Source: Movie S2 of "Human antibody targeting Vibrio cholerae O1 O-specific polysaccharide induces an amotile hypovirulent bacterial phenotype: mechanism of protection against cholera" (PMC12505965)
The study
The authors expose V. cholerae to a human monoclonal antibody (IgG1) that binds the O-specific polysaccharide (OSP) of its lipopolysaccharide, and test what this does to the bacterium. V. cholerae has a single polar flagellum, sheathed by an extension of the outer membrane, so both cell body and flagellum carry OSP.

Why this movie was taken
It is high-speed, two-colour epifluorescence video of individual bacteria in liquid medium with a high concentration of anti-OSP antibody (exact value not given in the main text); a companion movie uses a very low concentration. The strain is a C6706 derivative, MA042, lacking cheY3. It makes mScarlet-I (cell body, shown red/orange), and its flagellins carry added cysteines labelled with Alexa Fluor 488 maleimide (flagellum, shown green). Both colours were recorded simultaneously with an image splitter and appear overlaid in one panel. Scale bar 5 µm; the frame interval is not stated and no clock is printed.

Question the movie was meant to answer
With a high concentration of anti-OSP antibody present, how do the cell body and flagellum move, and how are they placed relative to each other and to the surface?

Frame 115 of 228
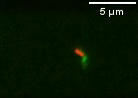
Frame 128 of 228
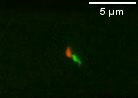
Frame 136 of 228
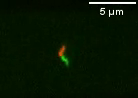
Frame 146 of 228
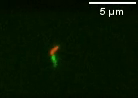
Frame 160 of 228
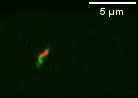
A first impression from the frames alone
The two halves of the movie seem to imply different clocks: either swimming is unusually slow or the stopped cell turns faster than heat alone allows. Seen: the stopped body reorients by tens of degrees, up to about 90°, within roughly 20 frames, while swimmers advance at about 0.3 to 1 µm per frame. Established knowledge: wild-type V. cholerae swims at tens of µm/s or more, and a rod of about 2 µm in water has a rotational diffusion coefficient of a few tenths of rad²/s. Inference: if the turning is thermal, the interval is probably several hundredths of a second or longer, making swimming only of order 10 µm/s and therefore impaired before the stop. If the interval is about 10 ms, the swimming is normal but the stopped cell turns too fast for passive rotation, so a motor turning a deformed filament, or shear, may be rotating it. The summary's comparison of turning with jitter favours passive motion, but it fixes only a ratio and not the clock. Either outcome changes the interpretation.

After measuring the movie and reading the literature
Stopped cholera cell turns modestly; swimming looks slow
In one cholera bacterium stopped under antibody, the amount of turning does not exceed what heat could cause at the authors' stated 20 frames per second, though a slow extra roll is not excluded, and the cells still swimming cover only about 12 to 20 micrometres per second, a slowness with no untreated control to explain it.

What could not be tested comes first: there is no raw frame interval, no motor-dead cell and no untreated cell. Everything about turning rests on one stopped cell.

The motions the first reader saw are real. In 5 of 5 segments, from at least two cells, swimmers advance 0.6-1.0 µm per frame after flow correction. The stopped body turns 52° rms in 20 frames, at most 103°. Its stop is earlier than stated: near frame 62, out of focus.

Heat moves and turns a body in a ratio set by its shape, so turning can be judged without a clock. A hydrodynamic model of the bent cell predicts, from its own wandering, 0.003-0.0076 rad² per frame for the long axis; 0.0067 was measured. The amount of turning is therefore compatible with heat (p 0.10-0.41), though for the larger length estimate it is up to 2.3-fold high.

Two results go the other way. The body's swing is more persistent than passive simulations give (p about 0.02; together with its amplitude, under 0.01). A slow roll of one turn per 70 frames does better, at 13.5%, but I chose that period after seeing the bend flip side and return. Residual motor rotation, flow shear and video smoothing remain possible and cannot be separated. And the circled cell in Movie S1 fails the ratio test (14-62 against 7.1); it is tilted, speeding up and only partly arrested, so it neither repeats nor refutes the result.

The supplement gives real-time playback at 20 fps and flow to the left. Taken literally, whole-cell turning is 0.13 rad²/s, not above the free-water estimate, and swimmers make 12-20 µm/s, with about 32 µm/s for a Movie S1 cell. Published means are 62 and 94 µm/s under other conditions. So the 'slow swimming' branch is the better supported. Yet wandering is then 5-9 times slower than the model expects, and an interval near 17 ms would make speed, wandering and turning all roughly ordinary. The either/or is not forced.

Nothing shows that antibody caused the slowness. The nearest paper opened found surviving swimmers not significantly slower under antibody. The source reports arrest with free flagella; I found no speeds or turning rates in what I read, and Fig. 5 shows none. What is seen: modest turning and slow-looking swimming. What is untested: cause and motor state.

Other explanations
1. Heat plus a slow directed roll of the bent cell (residual motor rotation or flow shear), about 30%. For: bend side reverses and returns; a simulated roll of one turn per 70 frames reaches the observed body amplitude and persistence in 13.5% of runs, against under 1% for heat alone; flow is real, channel 10 µm tall. Against: the period was chosen after seeing the data; only one out-and-back swing; even roll simulations mostly miss it; extra temporal smoothing by compression could raise the ratio. Motor and shear cannot be separated.
2. Wrong clock or scale, about 30% (independent of the above). At 50 ms, Dt (0.05-0.08 µm²/s) is 5-9 times below the free-water model (0.41-0.48). Near 17 ms, Dt is 0.15-0.24, Dr 0.40, swimmers 36-59 and the S1 cell 96 µm/s, all near ordinary, so the finding's either/or is not forced. S2 swimmers are no longer than the stopped cell (0.87-1.04 against 0.93-1.02 µm), suggesting short exposure, though tilt could hide blur. Against: the legend's 'real time (20 fps)'. Wall drag or underestimated size could also slow diffusion (inference).
3. Display or compression artefact as the source of the turning itself, under 3%: frames are distinct and turning is plain by eye. The body, flagellum and joining angles come from one cell and are not independent.

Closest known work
Nearest: PMC8092325 (opened). Anti-O-antigen antibodies on V. cholerae; control mean 62 µm/s at 37°C; remaining motile cells not significantly slower, inhibition 'primarily binary'; single-cell arrest mentioned as data not shown. Same: arrest of isolated cells. Left as new: per-frame speed, stop time and diffusion of one labelled cell. It speaks against antibody-caused slowing.
PMC8478464 (opened): O395-NT averages 94 µm/s, 23 µm/s at 1.8 mM sodium; frequent slowdowns; no antibody.
PMC7683404 (opened): anti-OSP antibodies including G1 reduce the percentage of motile cells; no speed found in the passages read.
PMC8088521 (opened): C6706 motility in mucus; no numeric speed retrieved.
PMC5749738, PMC8204294 (search results only): ZAC-3 antibody work.

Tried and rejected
'Turning fully explained by heat' (my first draft): narrowed. With 600 runs per setting, body persistence has p 0.015-0.023 with blur and 0.000-0.012 without; earlier 60-run sets put 2.25 outside most ranges too. Blur and tilt limits were added after seeing the first mismatch.
'Passive turning repeats in Movie S1': withdrawn; ratio 14-62.
Sensitivity check: a roll of one turn per 70 frames exceeds ratio 2.25 in only 14% of runs, so the ratio test is weak for finding slow rolls.
Detrended x motion is not simple diffusion: Dx rises from 0.0016 (lag 1) to 0.0042 (lag 16), while y stays near 0.002, so Dt is uncertain by nearly twofold.
Swimmer blur as an exposure gauge and pixel spectrum as an upsampling gauge: inconclusive. Model Dr varies about sixfold with cell size, so it cannot set the clock.

